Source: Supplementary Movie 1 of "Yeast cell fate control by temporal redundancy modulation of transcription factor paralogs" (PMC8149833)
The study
The authors film single budding yeast cells (Saccharomyces cerevisiae) under stress and follow two paralogous general stress transcription factors, Msn2 and Msn4, which can move between cytoplasm and nucleus. They ask how the two behave relative to each other, and what this means for target genes and survival.

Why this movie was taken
It is the example single-cell recording. Msn2-CFP (cyan, left image) and Msn4-YFP (orange, right image) are tagged at their own genes and imaged in the same cell in a microfluidic device. A dotted white outline marks the followed cell. The plot below is drawn as the movie runs: nuclear localization in arbitrary units (brightest pixels minus the cell median), cyan for Msn2 (left axis), orange for Msn4 (right axis). An arrow near 20 min on the time axis marks the switch from 2% to 0.1% glucose. About 2 min per frame; the axis runs to 300 min. No scale bar is shown.

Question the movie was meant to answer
How does the nuclear localization of Msn2 and of Msn4 behave over time in one cell around a drop in glucose, and how do the two compare?

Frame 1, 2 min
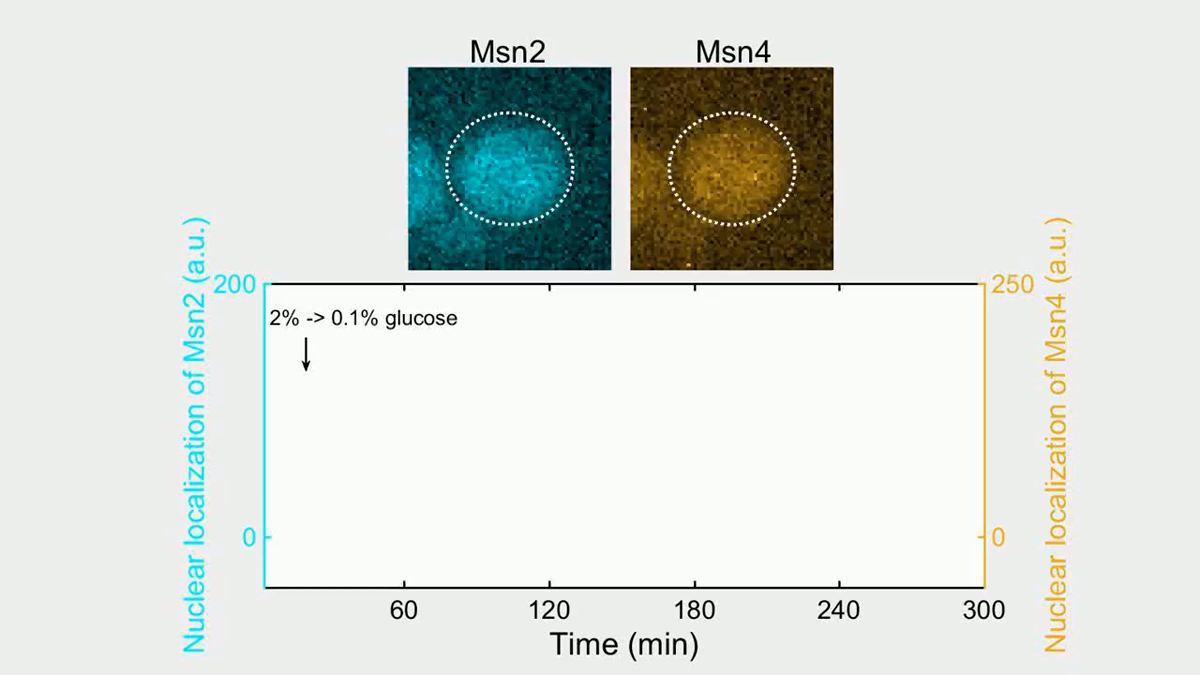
This budding yeast cell carries two paralogous stress activators, Msn2 and Msn4, each of which can bind stress response elements and switch on genes for stress protection and reserve carbohydrate metabolism. Location is their main switch. From other work, ample glucose keeps protein kinase A active through Ras and cAMP; PKA phosphorylates both factors, blocking import through their nuclear localization signals and favouring export by Msn5. When glucose falls, PKA activity drops, phosphatases strip those sites, and the factors enter the nucleus within minutes, sometimes afterwards in repeated pulses. Because both proteins sit in one cell and read the same upstream signal, the coming drop to 0.1% glucose tests whether they move together or whether each has its own import and export behaviour or noise.

At 2 min the cell is still in 2% glucose and holds both factors mostly in the cytoplasm: Msn2-CFP and Msn4-YFP each spread diffusely through the cell, with no compact bright nucleus, as high PKA activity would predict. Neighbouring cells, only partly in view, look similarly diffuse. Msn4 looks fainter, but the different fluorophores prevent a comparison of protein amounts. No localization trace has been drawn yet, so the image alone supports this resting state.

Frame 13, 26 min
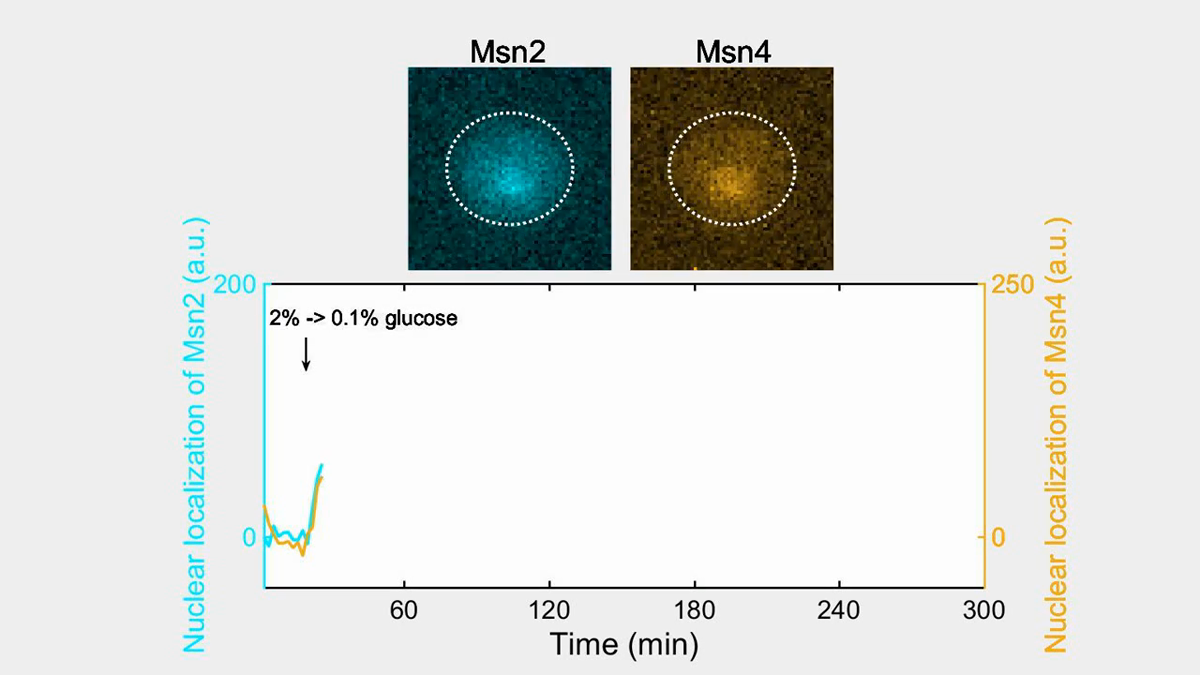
The cell now moves both paralogues into its nucleus within minutes of the glucose drop. Until about 18 min Msn2 and Msn4 stay diffuse and their traces hover near zero, so nuclear entry begins only around the switch. By 22 min each protein gathers faintly in one region, and by 26 min both have a compact focus in the same place, presumably the nucleus, with scores near 60 on their own scales.

This is too fast for much new tagged protein to be made and mature, so the existing pool is probably relocating: falling PKA activity would let phosphatases expose the import signals and weaken export. The cytoplasm looks dimmer too, but so does the background, so depletion cannot be judged by eye. Msn2 seems to lead slightly at 22 min, a gap of at most about one frame and within noise. The shared timing and place favour one common upstream signal. Target gene activation is not shown here.

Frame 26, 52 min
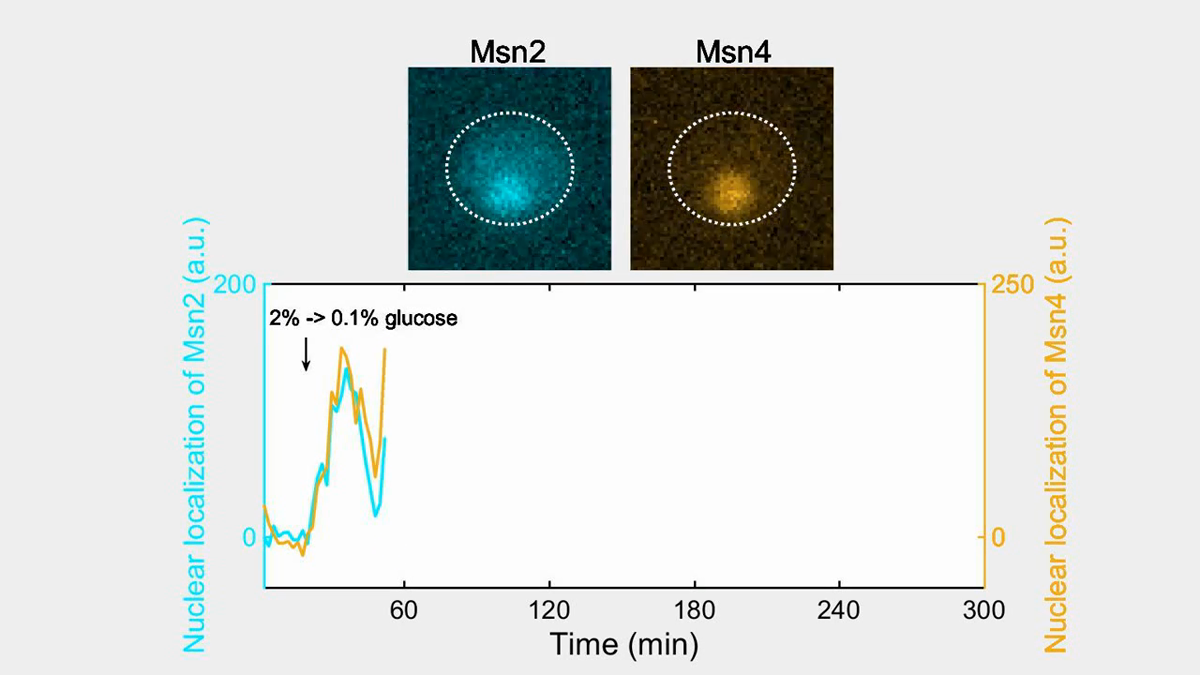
The cell completes a first nuclear burst of both paralogues, lets them partly leave, then starts a second entry while, as far as the movie indicates, glucose stays at 0.1%. Msn2 and Msn4 peak within a frame of each other near 34-36 min (about 130 and 185 on their own scales), fall together to 48 min, and rise again by 52 min. Import and export are therefore reversible here, probably because PKA activity partly recovers and then drops again.

The shared timing strengthens the case for a common upstream signal, but the paralogues do not respond equally. At 48 min Msn2 is nearly diffuse, whereas Msn4 keeps a nuclear focus; by 52 min Msn4 is back at its first peak and Msn2 reaches only about 60% of its own. Msn4 may be exported less readily or respond to a smaller fall in PKA activity. Focus drift could deepen a shared dip, but would not easily explain Msn4's selective retention; one trough cannot exclude noise.

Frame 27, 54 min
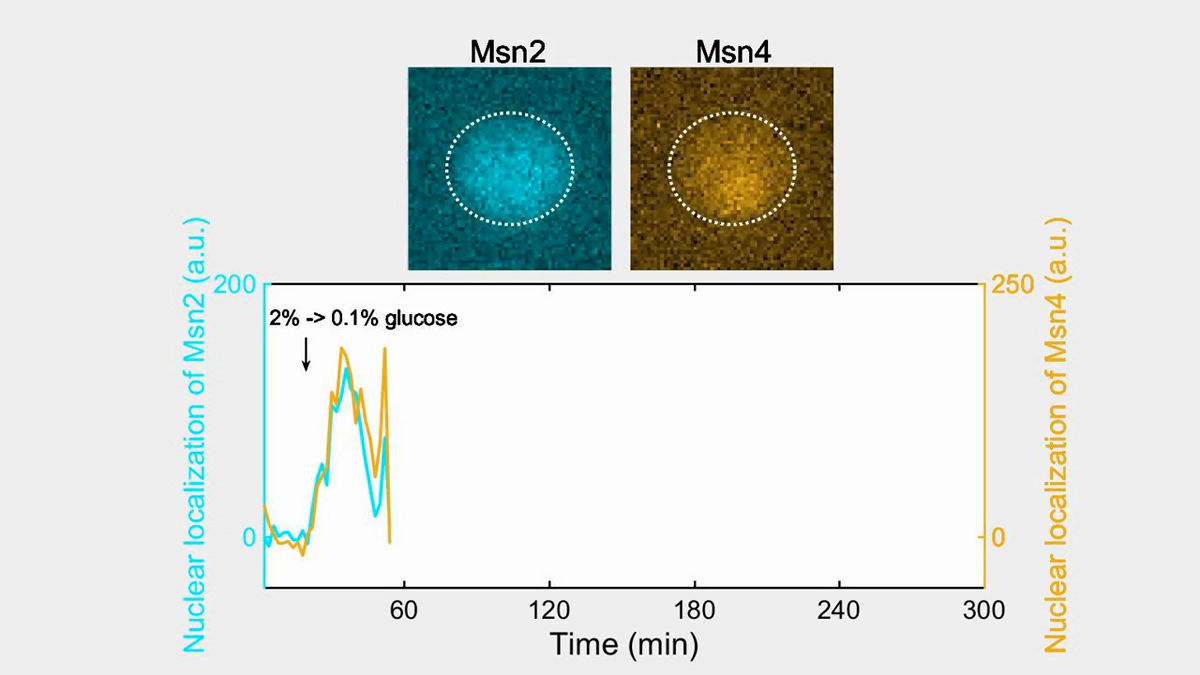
The cell empties its nucleus of Msn2 and Msn4 together within one frame, ending the second entry almost as soon as it began. Both compact foci dissolve into diffuse signal. Msn4 keeps only a faint, broad patch where the nucleus was, and its score falls from about 185 to near zero; Msn2's newest point is largely hidden behind Msn4's line, but its image is diffuse too.

This is much faster than the first exit, which was only partial after about 12 min. A focus slip strong enough to dissolve both nuclei would also have blurred the cell's outline, which is as sharp as in the frames before, so real export is the better reading. It probably reflects a rapid rebound in PKA activity, rephosphorylating both factors so that export outpaces import; a small movement of the nucleus out of the focal plane is harder to exclude. The shared drop fits a common signal and weakens my earlier suggestion that Msn4 leaves the nucleus less readily.

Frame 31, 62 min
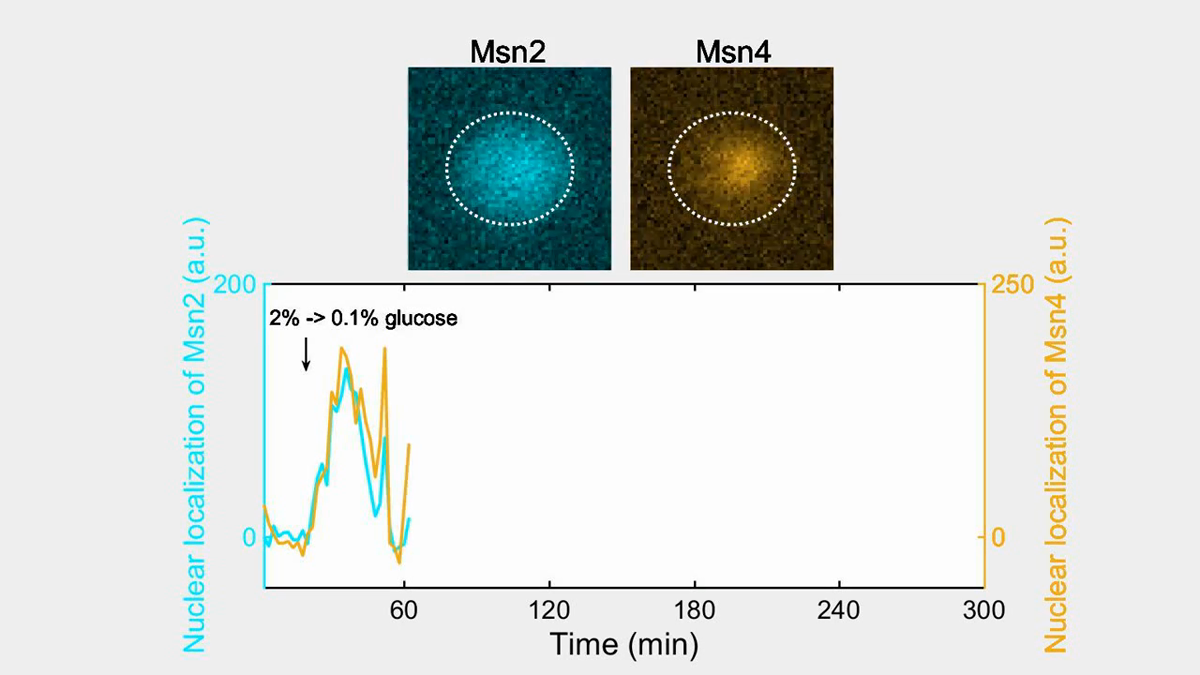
The cell keeps both factors out of the nucleus for several minutes, then starts a third entry that is almost entirely Msn4. From 54 to 58 min Msn2 and Msn4 stay diffuse with scores at or slightly below zero, which again favours real export at 54 min. PKA activity probably recovered enough to rephosphorylate both.

Msn4 then gathers into a faint focus at 60 min and a compact one by 62 min, at about half its first peak. Msn2 looks spread through the cell, with at most a slight excess over Msn4's focus; its score is only about 15, roughly a tenth of its peak. Because the paralogues now differ during entry, slower Msn4 export alone is a poor explanation. A small fall in PKA activity may suffice to import much Msn4 but little Msn2, or Msn4 may be imported faster. Msn2 could still follow within a few frames, which would make this a delay rather than a difference in sensitivity.

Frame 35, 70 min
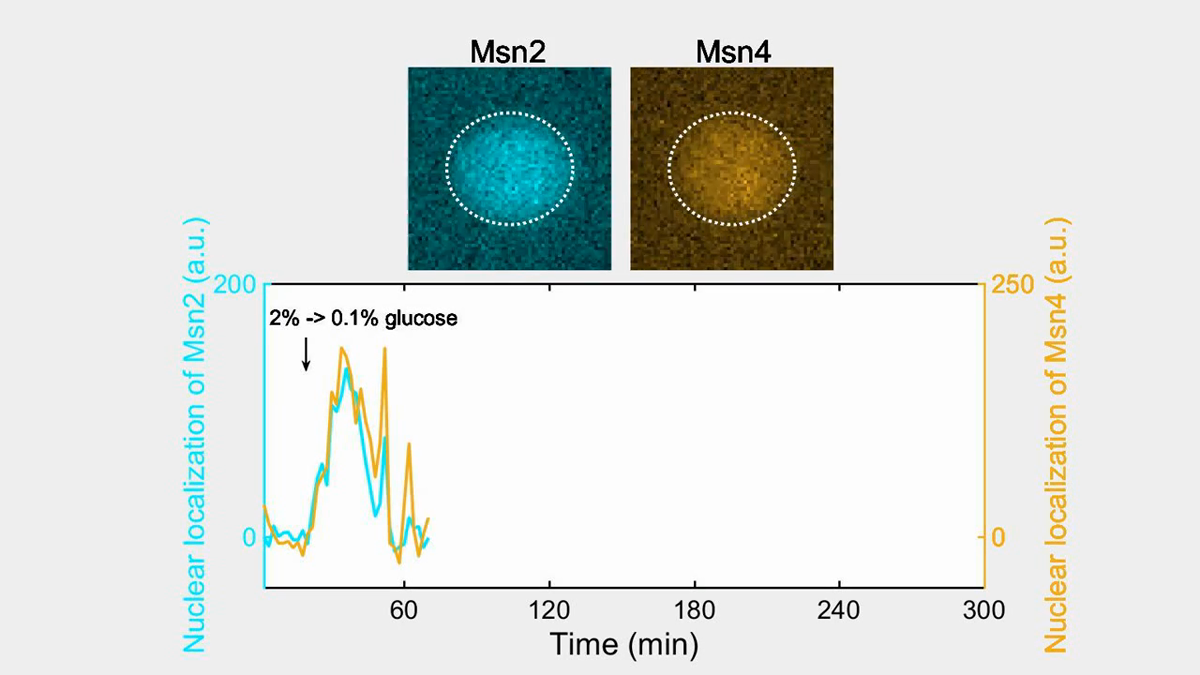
The cell ends the third entry almost at once, returning Msn4 to the cytoplasm before Msn2 accumulates more than a trace in the nucleus. Msn4's compact focus at 62 min is reduced to a faint, broad patch by 64 min and is essentially gone by 66 min, while its score falls from about 90 to near zero. Msn2 fades from its slight excess at 62 min and stays diffuse, so a simple delay of a few frames now looks unlikely. The pulse may still have been too short for a slower-importing Msn2, or the fall in PKA activity too small to release it.

This second collapse within a frame or two, with the cell outline again staying sharp, shows that the cell can clear its nucleus this fast, probably by rapid rephosphorylation.

Both factors then hover near their pre-switch scores through 70 min; Msn4's last rise, to about 20, does not yet exceed noise. So far the cell answers continued 0.1% glucose with brief entries that Msn4 registers more strongly, and it is too early to call it adapted.

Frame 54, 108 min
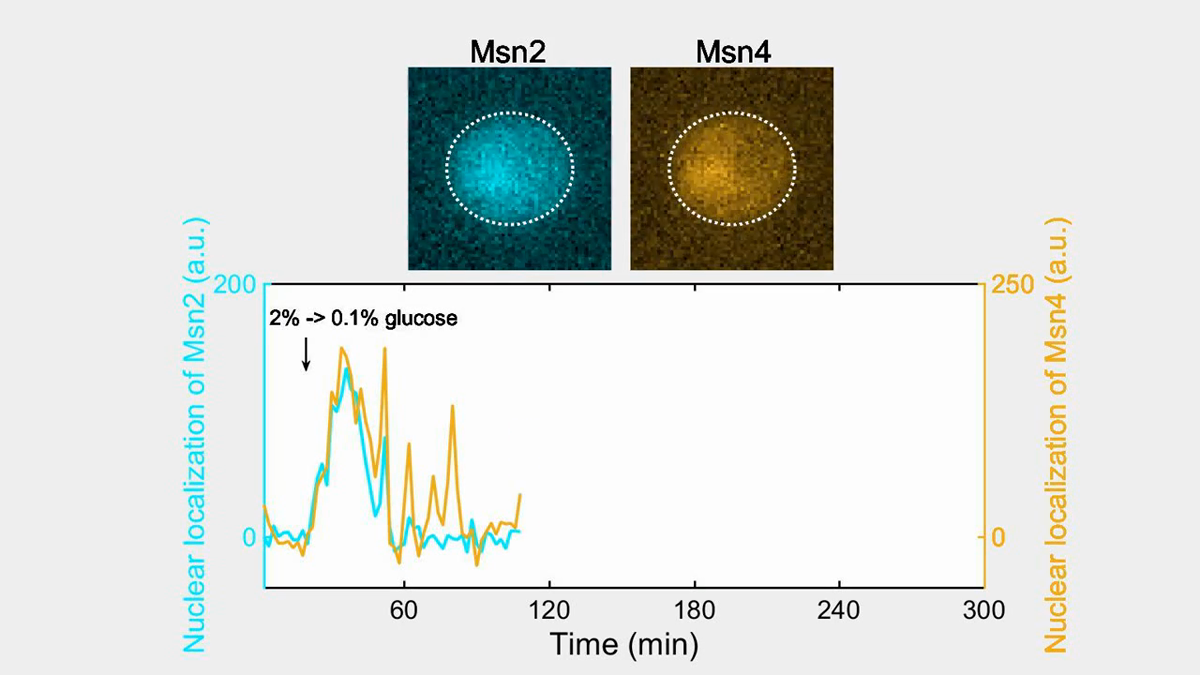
The cell sends Msn4 into the nucleus twice more in 0.1% glucose while Msn2 stays cytoplasmic. Msn4's score reaches about 60 near 72 min, then about 130 near 80 min. At 80 min Msn2 is no denser at Msn4's focus than in quiet frames; at 82 min a fading Msn4 focus remains. The rise to 20 at 70 min was probably the start of the first pulse.

The cell's whole Msn4 signal also climbs by roughly half between about 58 and 100 min, while Msn2 rises by only about a fifth. This fits new Msn4: from other work, Msn4 expression responds to the environment while Msn2 expression is stable (PMC6874299). A larger pool enlarges Msn4's score but cannot explain the missing Msn2.

Slow Msn2 import is a weak explanation, because both factors climbed together at 22-26 min. A fixed difference in sensitivity also strains, since similar Msn4 came with substantial Msn2 in the first burst. Msn2 may have become less responsive, or Msn4 may have its own import and export fluctuations.

Both then stay out of the nucleus from about 86 to 106 min. At 108 min Msn4 forms a broad patch (about 40), with only a hint of Msn2 there.

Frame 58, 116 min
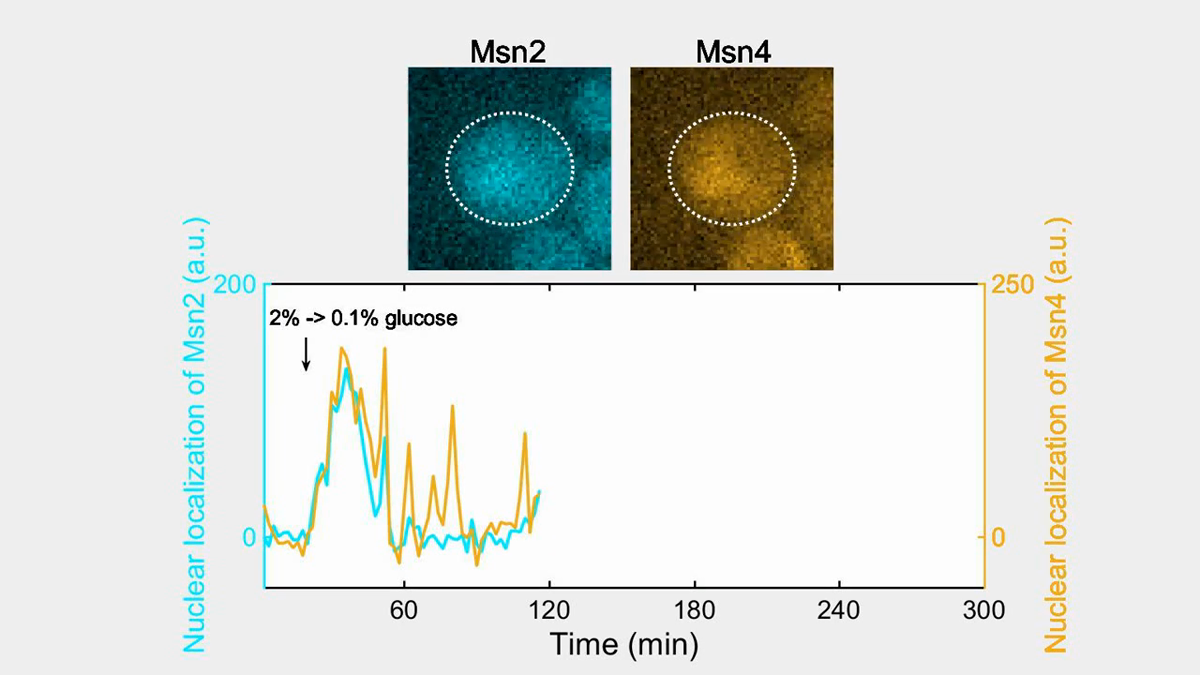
The cell fires another brief pulse led by Msn4, so the patch at 108 min was the start of a real entry. Msn4 condenses into a clear nuclear focus at 110 min (about 100), is nearly diffuse by 112 min, then partly regathers in the same place at 114-116 min (about 40). The outline stays sharp at 112 min, so rapid export and re-entry is the likelier explanation.

Msn2 joins weakly this time. At 110 min it gathers over Msn4's focus, clearly above its spread in quiet frames, although its score is only about 15 and its enrichment roughly a quarter of its first peak; a trace returns at 114 min. The score of about 37 at 116 min is less trustworthy, because Msn2 is then broad rather than nuclear and neighbouring cells have come alongside, whose light could enter the score. The cell can therefore still mobilise some Msn2, which argues against complete desensitisation and for a shared signal that Msn2 mostly reads more weakly in this period.

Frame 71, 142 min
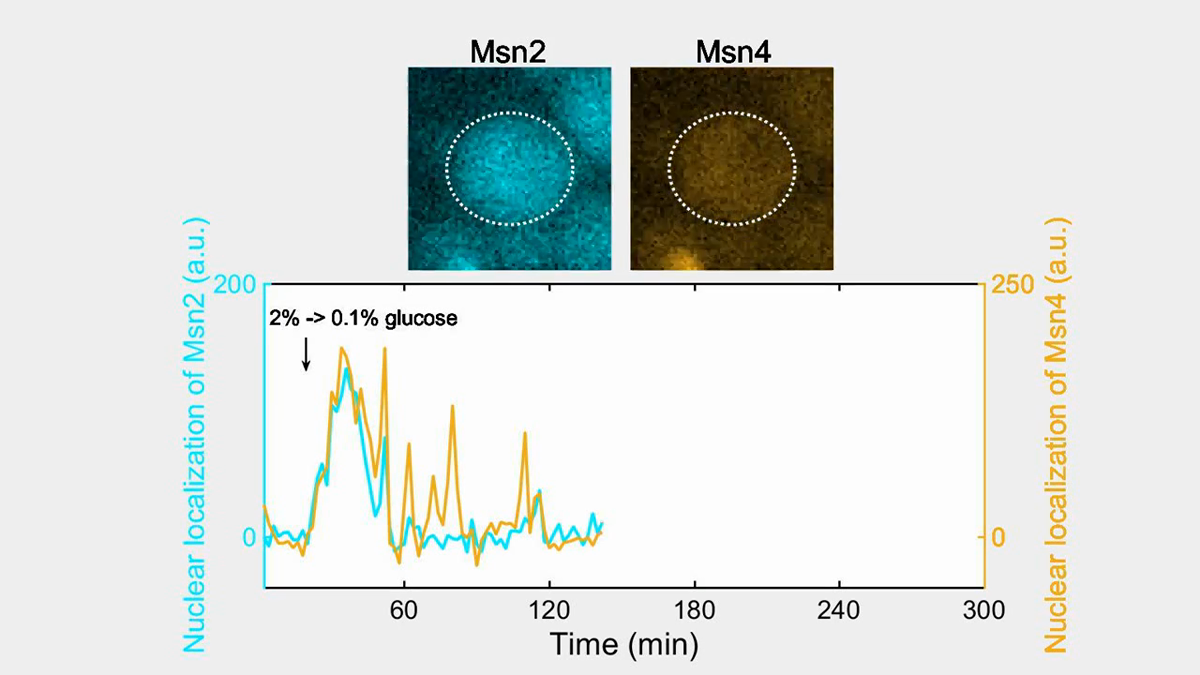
The cell ends the 110-116 min episode and holds both paralogues in the cytoplasm for about 24 min, slightly longer than the quiet spell before it. By 120 min Msn4's patch has dispersed and both scores are back near zero. Msn2's weak entry at 110 min is therefore not followed by a stronger one, so reduced responsiveness remains possible. Its later rise to about 18 at 138 min has no compact nucleus behind it and is within noise. PKA activity has probably recovered enough in 0.1% glucose to keep both factors phosphorylated, though earlier lulls ended in new Msn4 pulses.

The dimmer Msn4 at 142 min is probably display rescaling, since the background darkens too, rather than sudden protein loss. A cell at the field edge then shows a bright spot in both channels, apparently nuclear. If so, neighbours sharing this medium are out of step, pointing to fluctuations within each cell rather than in glucose supply.

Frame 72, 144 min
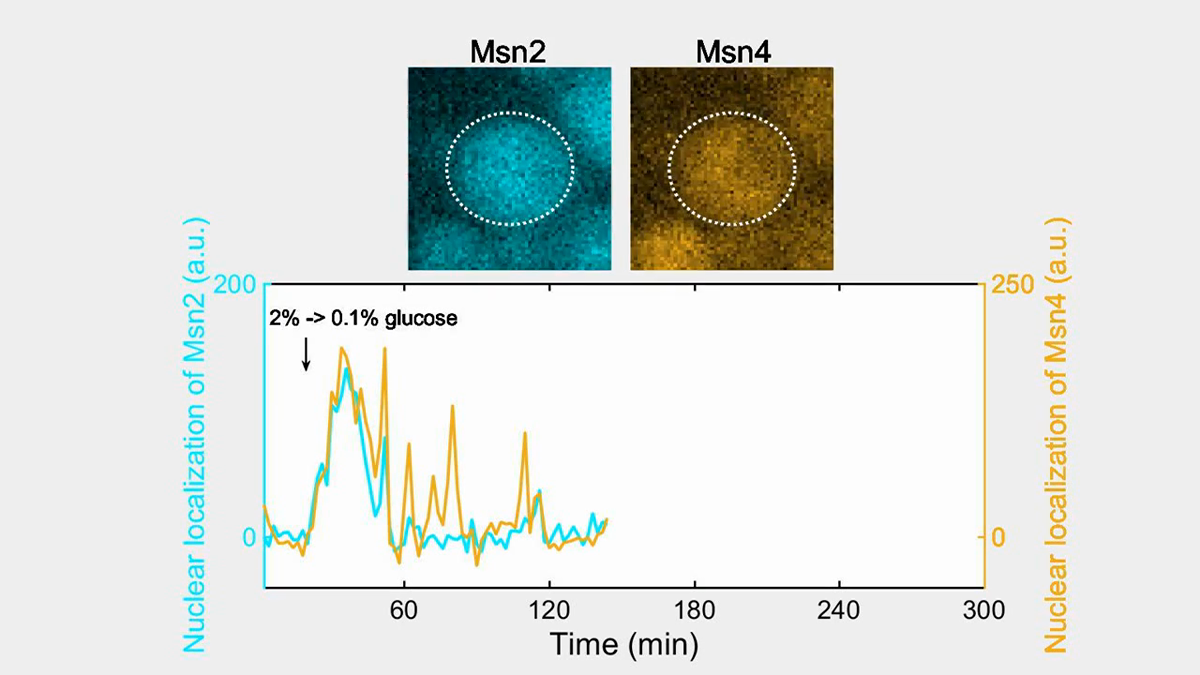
The followed cell still holds both paralogues in the cytoplasm, so the quiet spell now reaches about 26 min. Msn4 is slightly uneven but has no compact nuclear focus. Its score edges up to roughly 15-20, within noise, although the 72 min pulse also began with a rise this small. Msn2 stays diffuse.

The clearer change is in the neighbour at the field edge, which loses its bright spot in both channels within one frame and now looks diffuse. If that spot was its nucleus, the neighbour has exported both factors as abruptly as the followed cell did at 54 min, probably through a rebound in its own PKA activity; a shift in its position or focus could look the same. The followed cell's Msn4 brightens again just as that spot disappears, supporting display rescaling rather than protein loss at 142 min. The neighbour's spot suggests that some cells can still mobilise Msn2 this late, but does not show that this one can.

